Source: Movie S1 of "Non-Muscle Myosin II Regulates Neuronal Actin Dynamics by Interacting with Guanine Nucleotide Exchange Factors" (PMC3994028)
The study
The authors use cultured rat hippocampal neurons (from day-18 embryos) and PC12 cells to ask whether non-muscle myosin II affects actin and the shape of growth cones and distal axons through guanine nucleotide exchange factors, the activators of Rho GTPases. Blebbistatin is a drug that inhibits the ATPase activity of myosin II.

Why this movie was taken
It is the live companion to fixed, actin-stained growth cones with and without the drug. It shows a growth cone of a cultured hippocampal neuron, with 50 µM blebbistatin, filmed for about 1 h on an inverted microscope with a CCD camera. Single panel, grey transmitted-light image; no fluorescent marker is mentioned. The label "Added Blebbistatin" is absent from the first frame and present in the last, so the drug seems to be added during the film; the exact moment is not stated. The printed clock runs from 00:00 to 55:21, apparently min:s. White arrowheads mark filopodial protrusions. No scale bar; frame interval not stated.

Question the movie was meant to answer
How do the shape and movement of the growth cone and its filopodia compare without and with blebbistatin?

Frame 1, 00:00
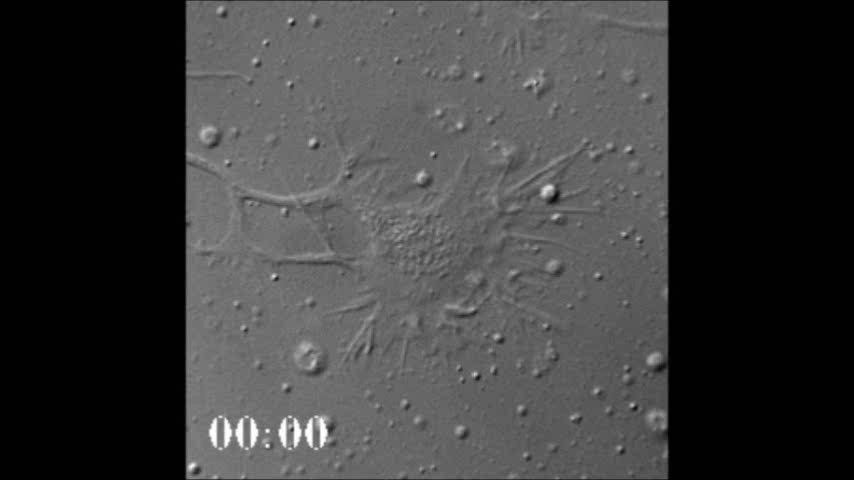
This neuron ends in a broad, flat growth cone, the motile tip that steers and extends the axon. The neurite reaches it as two linked strands, and organelles carried along the shaft probably collect in the densely granular central domain. Around that lies a thin, smoother periphery, where actin should dominate; straight filopodia, most likely bundled actin filaments, radiate from it. They are longest on the side away from the shaft, with shorter clusters along one flank and back toward the neurite.

In growth cones generally, actin assembles at the leading edge and filopodial tips, while non-muscle myosin II pulls on actin arcs and bundles nearer the centre. That pull helps drive actin rearward, and contributes to severing bundles and to holding microtubules and organelles centrally. Filopodial length thus reflects assembly balanced against rearward flow and disassembly. Blebbistatin blocks myosin II's ATPase, leaving it weakly bound to actin, so it tests how much of this shape depends on contractility. The study also asks whether myosin II acts through the exchange factors that activate Rho GTPases, which this unlabelled view cannot show.

With no drug label yet, this is presumably the untreated state: spread, with centre and periphery distinct and filopodia extended. One still cannot show whether they are growing or retracting.

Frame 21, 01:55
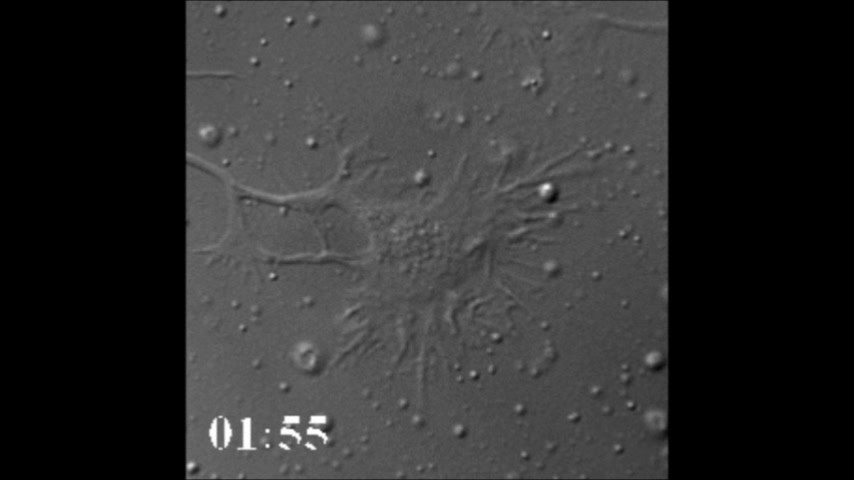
The growth cone is remodelling its edge within two minutes while the neurite strands and granular centre stay in place, so the actin periphery is far more dynamic than the rest. Along the flank, the few filopodia of the first frame give way to a denser fan, including one long, straight filopodium reaching well beyond the earlier tips. On the side away from the shaft, several long filopodia are shorter or replaced, while the longest pair's position stays occupied. Protrusion and withdrawal therefore run side by side, probably set by local actin assembly against rearward flow and disassembly.

Thick folds also come and go: one stood out at the distal margin at 01:00 and has since subsided, and curved ridges now line the lower distal edge. These are probably ruffles, poorly attached membrane lifted and carried back. The granules look less crisp, possibly from focus. With no drug label, this is presumably the baseline turnover, without net advance.

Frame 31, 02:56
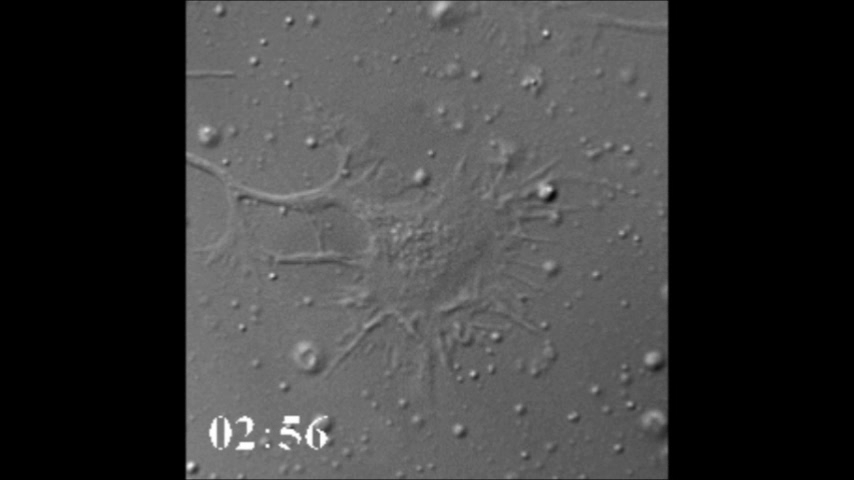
The growth cone is reorganising its flank bundles while the granular centre and neurite strands hold position. Near the neurite, a group of short, parallel ridges has given way to one thicker, straight bundle running to the cone's margin. Its outer tip lies almost where the earlier tip was, so most of the change is at the inner end. Neighbouring filopodia probably merged, or the margin drew back and exposed more of a bundle whose tip is stuck to the substrate. Its straightness would fit tension, possibly from myosin II, but force is not visible here.

Along the same flank, the curved ridges have been replaced by a sharper rim, and the long filopodium has faded. At the distal edge, the long pair now ends closer to the cone, leaving a thin, bent process beyond, while the thick inner fold has subsided. With no drug label, this is presumably still baseline turnover: protrusions withdraw and regroup without the cone advancing.

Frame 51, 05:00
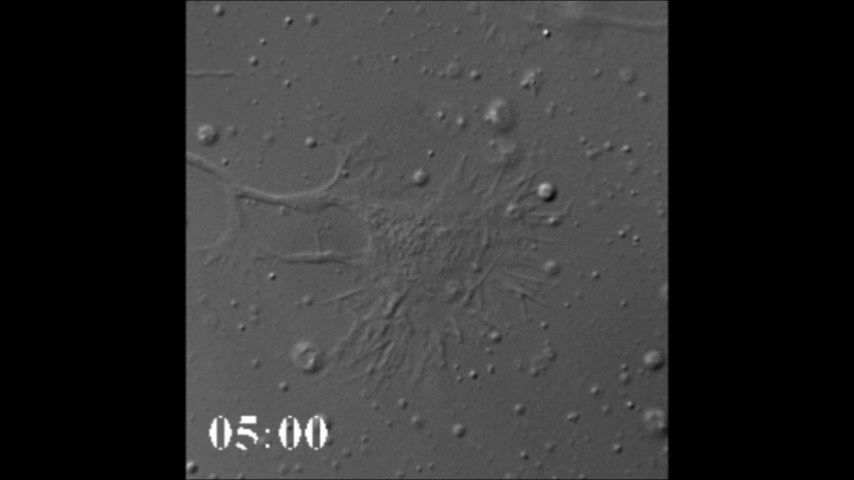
The growth cone is re-spreading along the flank where its margin looked drawn in. The single thick bundle thinned within the first minute. By 05:00 a broad sheet filled with fine, criss-crossing ridges occupies the sector beside it, with an edge running out roughly along the bundle's old line. This favours the second reading in my last note: the margin had withdrawn and left an anchored bundle, and new actin assembly has probably pushed membrane back out along it. The crossing ridges suggest many small bundles not yet gathered or aligned, though small ruffles could look similar.

Nearer the neurite, one straight filopodium has replaced blurred ridges. On the distal side, a fold rose by 03:56 and largely subsided, the sharp lower rim flattened, and straight bundles now extend inward from the filopodia. The granular centre and neurite strands hold position. Illumination dropped by 05:00, so fainter strands need not mean thinning. No drug label is visible, so this still presumably reflects untreated turnover.

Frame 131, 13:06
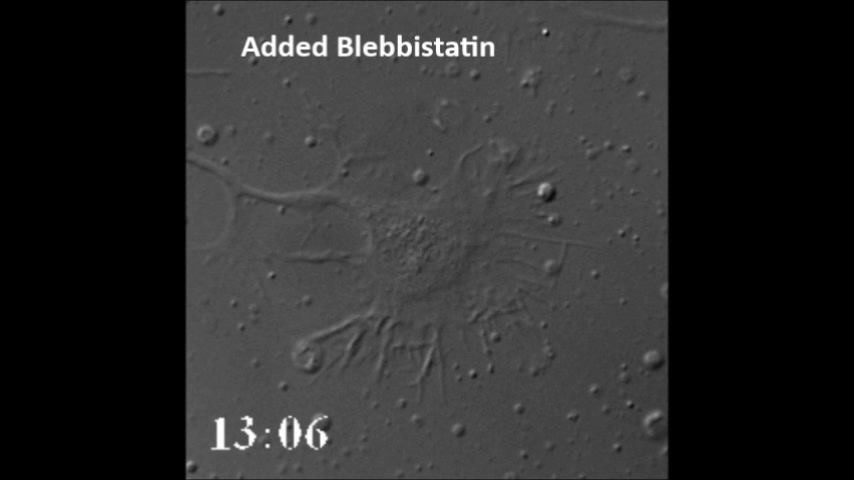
Blebbistatin enters at about 10:06, when the label switches on over that image, so my earlier notes described untreated turnover and 11:06 is the first image under drug. Before it, the flank keeps cycling: its sheet fans out at 06:00, gathers into thicker bundles by 07:04, re-spreads, and sends out long filopodia by 10:06.

The flank then changes within a minute. By 11:06 those filopodia are gone, the membrane between the bundles has drawn back, and one process meets an adherent particle, where a process still ends at 13:06, probably anchored. Its neighbours become separate, branched processes with a bridge between two of them. On the distal side, one filopodium at 13:06 reaches well beyond its neighbours and carries a thin side branch. Toward the upper edge, a process that stayed straight through 11:06 is bent over by 12:06, its tip close to an adherent particle cluster.

Bending would fit lost tension, and the long filopodium less rearward pull or bundle severing. But withdrawal and bundling also occurred untreated, and in Aplysia growth cones brief blebbistatin lengthened filopodia without removing the actin veil between them (PMC3281045), so three minutes cannot establish a drug effect. The granular centre and neurite strands remain in place.

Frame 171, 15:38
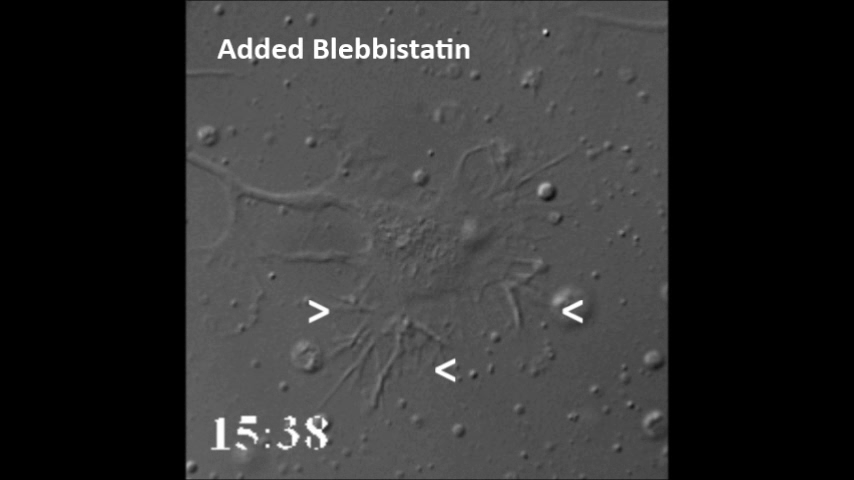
Under blebbistatin, the growth cone keeps making and rebuilding filopodia, so the drug has not frozen its edge; actin assembly probably continues while myosin II's pull weakens. By 14:08 the flank process has swung off the adherent particle and passes just beside it, so the anchor I proposed held for only about two minutes, and release did not make the process withdraw at once. Farther along the flank, two parallel processes stand at 14:38, one straight shaft with a knob-like inner end dominates at 15:08, and by 15:38 several branched, kinked processes converge on a node, with little membrane visible between them. Their tips reach little farther than at 13:06: this is rearrangement, not net outgrowth.

On the distal side, the long side-branched filopodium is gone by 14:08 and bent, forked processes stand lower on that margin, while a straight filopodium has extended toward the upper edge by 15:08 and persists. The bent upper process also remains. Kinks and branches could reflect reduced tension and poorly aligned bundles, but ordinary turnover remains possible. The neurite strands hold; the granular centre looks smaller and less distinct, perhaps partly from focus.

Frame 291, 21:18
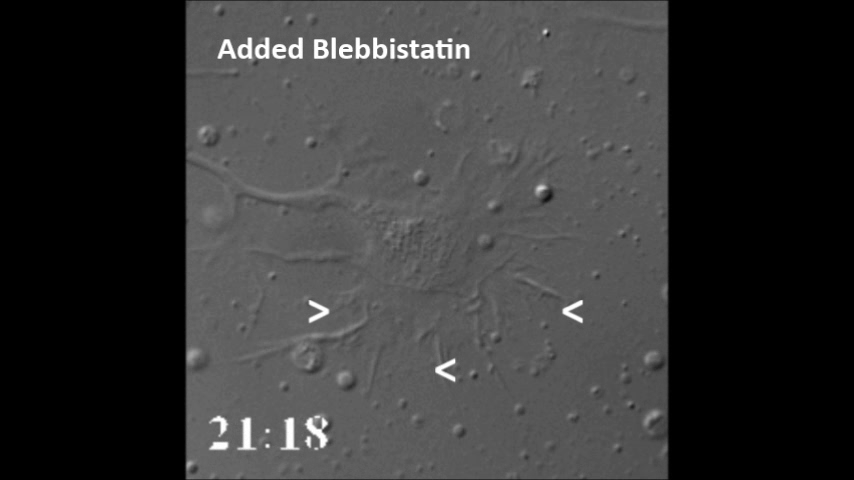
About ten minutes into blebbistatin, the growth cone can still send out a process longer than any seen earlier on its flank. Near the neurite, short bundles converge, shorten and cross until 20:18. By 20:48 a thick process hooks around past the adherent particle, its outer part blurred, and by 21:18 it runs sharp, straighter and tapering well beyond the particle, back along the shaft. Fast actin assembly with weaker rearward pull could produce this. But the blurred outer part suggests much of that length already existed above the substrate at 20:48, so an existing bundle may have swung round and settled. One such event does not show that filopodia are now longer overall.

Elsewhere the edge keeps cycling. The lower flank re-spreads as a finely ridged sheet around 19:18, then leaves sparse, separate filopodia. Distally, a fan of thin, fairly straight filopodia forms from 17:17; a few remain, while the long upper filopodium is lost after 20:18. The bent upper process became a short, straight spike by 17:17, so its bend was no lasting sign of lost tension. The granular centre is crisp again, so its apparent shrinkage was probably focus.

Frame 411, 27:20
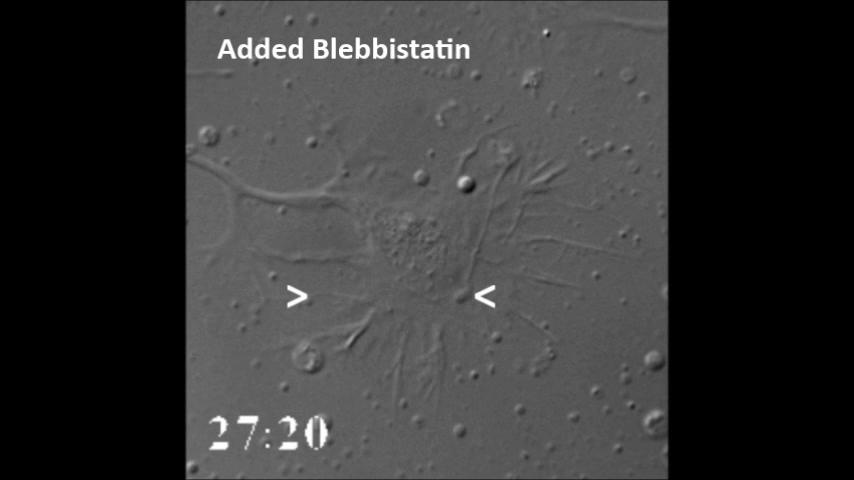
About a quarter-hour into blebbistatin, the growth cone still builds, gathers and loses bundles within a minute or so, so actin remodelling here does not depend on full myosin II activity. The long process along the shaft is gone by 22:19, leaving a compact fold; it was brief, not lasting outgrowth. By 23:19 a fan of fine filopodia replaces it, becoming a near-parallel comb by 24:19. These gather into fewer, thicker bundles, including a forked one by 25:19.

On the distal side, straight filopodia by 27:20 are more numerous and reach well beyond those at 21:18. Weaker rearward pull with continued assembly would favour this, but one such fan could be ordinary turnover. A long, straight bundle with a knobbed end also now spans the distal cone beside the centre, perhaps a lifted or reoriented filopodium.

A refractile particle moves inward over the distal periphery, mostly from 23:19 to 24:19. If attached, it suggests residual rearward flow, though loose particles drift nearby.

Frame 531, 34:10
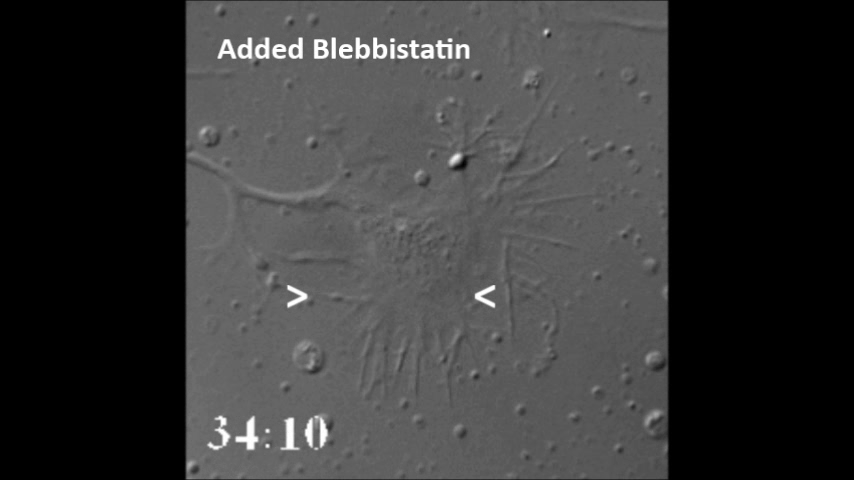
Some twenty minutes into blebbistatin, the growth cone still extends and dismantles long filopodia without net advance. On the flank near the neurite, the forked bundle lengthens by 29:09, then its arms separate; by 30:09 the upper arm swings toward the shaft, and by 30:39 it has probably merged with a thin process already lying there. The resulting long process, with a branched tip, hooks by 32:10, and a minute later little but bead-like swellings remains, probably membrane gathering as the actin core buckles or disassembles. So withdrawal does not need full myosin II activity. The lower flank ends with a comb of near-parallel filopodia.

Distally, the knobbed bundle is gone by 30:09, while long, straight filopodia form toward the upper edge from 32:10 and one bundle lies across the periphery. Such misalignment would fit weakened contractility, but is not specific to it.

At the upper margin, the old curved process is lost after 31:09, and by 33:10 a cluster of filopodia has replaced it, radiating from beside the refractile particle. The particle drifts slightly inward, then shifts outward between 31:09 and 32:10, weakening my earlier suggestion of rearward flow. The lower neurite strand looks shorter and less continuous by 34:10, from thinning or focus; the upper one holds.

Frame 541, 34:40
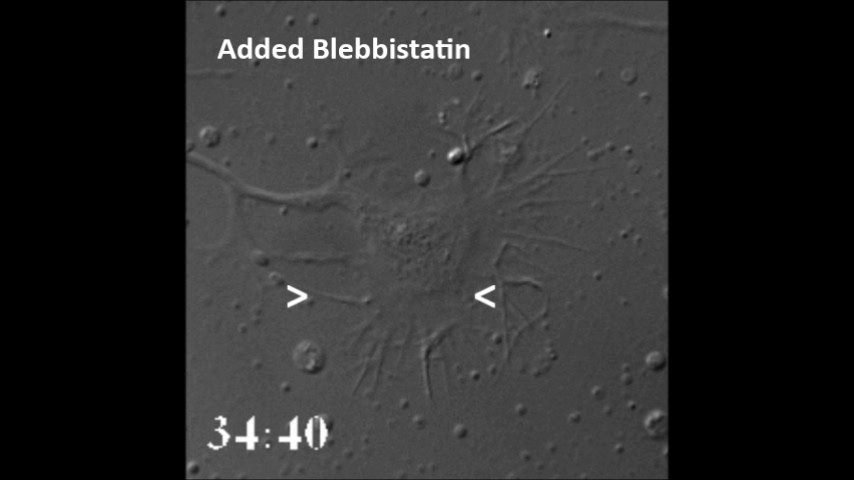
The growth cone regroups filopodia within half a minute, so bundles can still gather about 24 minutes into blebbistatin. Along the lower flank, the near-parallel comb has given way to a thick, kinked, forked bundle, with crossing filopodia closer to the neurite. Neighbouring bundles probably zipper together through crosslinkers, or are swept together by residual flow; incomplete myosin II inhibition could also contribute.

On the distal side, the bundle lying across the periphery now joins bent, looping processes, which would fit poorly tensioned actin, while straighter filopodia fan out above and a curved one there is gone. The branched process by the refractile particle has thickened and lengthened.

Near the neurite, a thin thread runs from the outer swellings toward the cone, so the withdrawal I described was probably incomplete. A swelling now sits at its inner end, either carried inward or newly formed. The granular centre and upper neurite strand hold.

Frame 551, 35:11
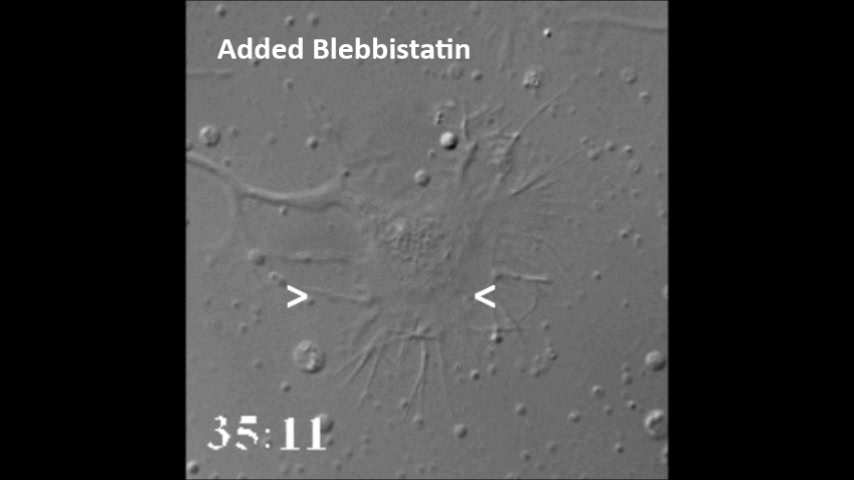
The growth cone undoes within half a minute the bundling I just described, so filopodial grouping stays reversible about 24 minutes into blebbistatin. Along the lower flank, the thick, kinked fork has given way to separate, fairly straight filopodia, some reaching a little farther out. They fan from a short bundle lying along the inner margin, where their bases probably splay apart or the fork's arm has swung round.

On the distal side, the bent loops collapse to one short, thick, straight bundle with faint curved remnants, and several filopodia above fade. Loops this brief are weak evidence of lasting tension loss; bundles could also be pivoting or changing focus.

The refractile particle shifts outward, away from the branched process, which now looks broken into pieces. It therefore no longer serves as a tracer of flow. Near the neurite, the thread persists, but its inner swelling has flattened or merged into the cone. The granular centre and upper neurite strand hold.

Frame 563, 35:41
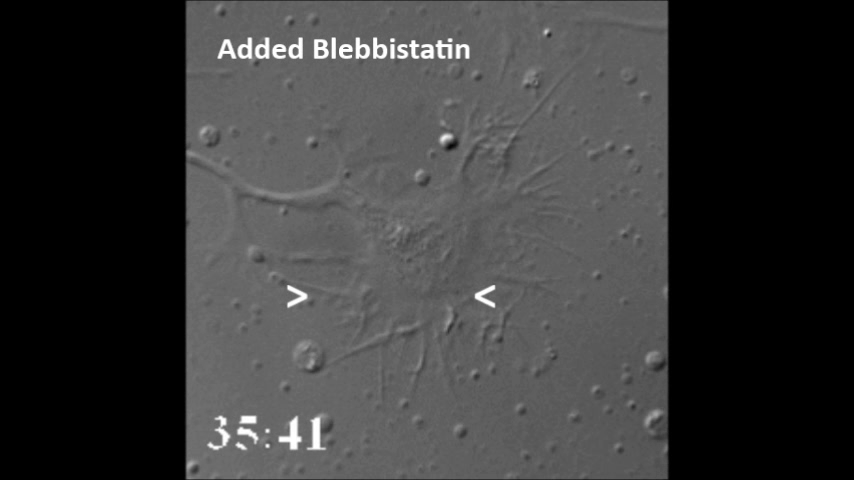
The growth cone gathers its lower flank again within half a minute, so grouping and separation of filopodia still alternate about 25 minutes into blebbistatin. The splayed filopodia nearest the neurite are replaced by one long, tapering bundle, continuous with the short bundle on the inner margin and ending against a large round particle. Its tip lies only slightly beyond the earlier tips, so neighbours probably zippered together and aligned rather than growing out. Its straightness suggests some tension, perhaps between an anchored tip and the cone, from residual myosin II or other forces. Filopodia farther along the flank stay separate.

Closer to the neurite, small ridges and a curved process form at the inner end of the thread, probably local ruffling. Distally, the thick straight bundle thins into a fainter, longer filopodium, bent processes reappear below it, and a fan re-forms above. The branched process by the refractile particle looks continuous again, so its apparent breakage was probably focus or brief rearrangement. The neurite's upper strand holds.

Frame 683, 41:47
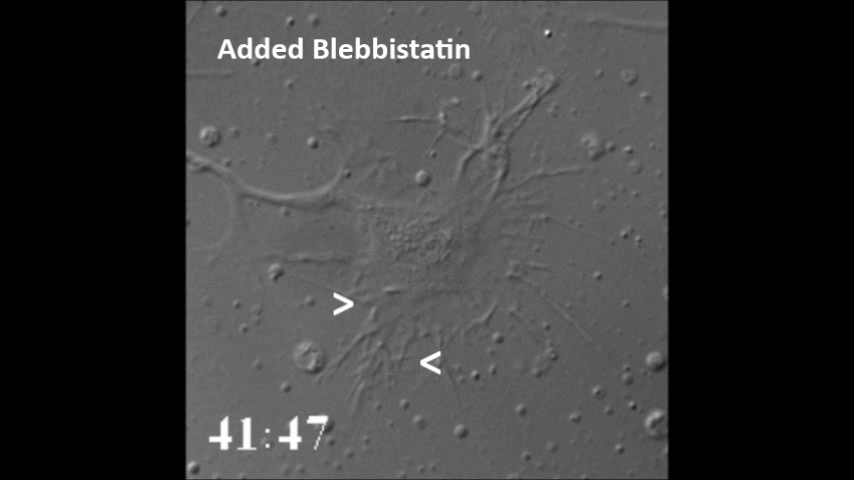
The growth cone is building a side arm at its upper distal margin that outlasts its filopodia, about 30 minutes into blebbistatin. The branched process there becomes a thick, curved stalk by 36:11 and stays in place as filopodia come and go from its end. By 41:47 it has two ridged sides running back into the cone, and a new thick, forked extension reaches an adherent particle cluster. Filopodia there have probably consolidated into a small lobe or early branch. In other growth cones, myosin II contractility restricts microtubules from filling the periphery, and blebbistatin lets more of them into filopodia (reviewed in PMC7563147); that could stabilise this arm, but microtubules are not visible here.

Along the lower flank, turnover continues: short crossing bundles at 37:41 give way to one thick, straight bundle at 38:41. This thins, a thick bundle stands there again at 40:47, and by 41:47 a branched, kinked fan replaces it. Gathering therefore still reverses within minutes. Distally, a long, thin filopodium now extends past its neighbours. The neurite's upper strand holds.

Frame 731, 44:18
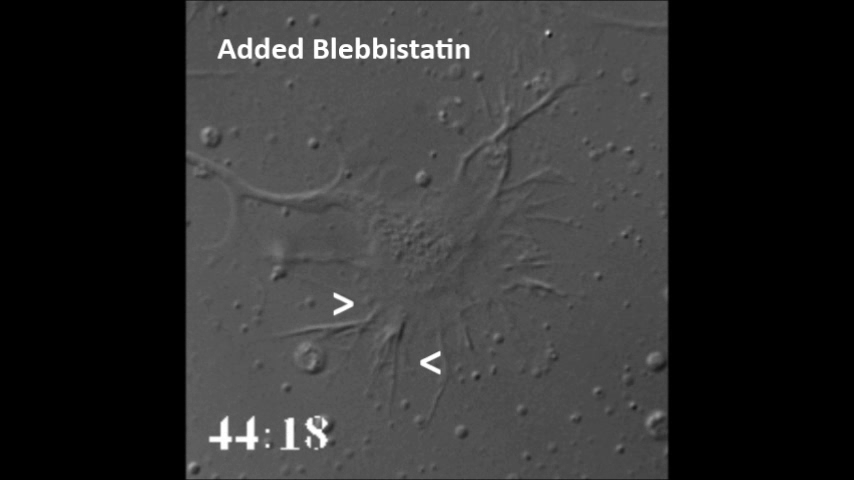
About 33 minutes into blebbistatin, the growth cone reorients filopodia on its lower flank and lengthens one. The kinked fan straightens into separate bundles by 42:17, and by 43:18 one reaches the large round particle. At 43:48 crossing filopodia pass beside that particle, and by 44:18 a single tapering bundle runs well beyond it, pointing back along the shaft. This stepwise sequence favours bundles pivoting at their bases and merging while actin assembly extends the tip, though replacement of one bundle by another is possible. If the particle was an anchor, it held only briefly. Farther along this flank, thin filopodia now stand apart with little membrane between them.

The side arm persists, supporting consolidation into a lobe or early branch: its two ridged sides still meet at a node, from which a thick, straight process now reaches slightly past the particle cluster while finer filopodia turn over around it. On its neurite side, a very thin filopodium stretches far across the open space at 42:17-42:47 and is mostly gone by 43:48, so even the arm's longest filopodia are exploratory. Distally, the long, thin filopodium is lost, and shorter, partly kinked ones replace it. The cone's granular centre stays in place, so it still makes no net advance.

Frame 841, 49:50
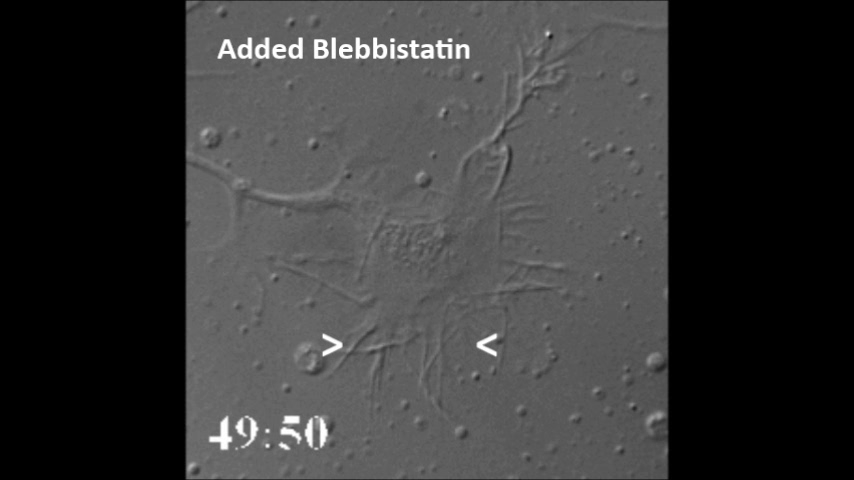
The growth cone's side arm keeps developing, which strengthens the lobe-or-early-branch reading about 39 minutes into blebbistatin. Its two-sided base persists, while its outer stalk lengthens and by 45:48 ends in a small, filopodia-bearing tip of its own. By 49:50 a thin strand joins that tip to a neighbouring process, probably a first contact. Actin assembly with weakened central pull could favour such an arm, but this unlabelled view cannot test that.

The lower flank still rebuilds within a minute: the long bundle is lost by 44:48, a shorter one touches the large round particle until 46:49, and crossing, kinked filopodia stand there by 49:50. From 47:49, straight bundles also lie along the neurite-side margin, and by 49:50 others border the granular centre and distal edge. Such tangential bundles would fit impaired radial organisation, or margins drawn taut between anchors.

A swelling moves along the shaft to the neurite's branch point, probably cargo travelling toward the cone.

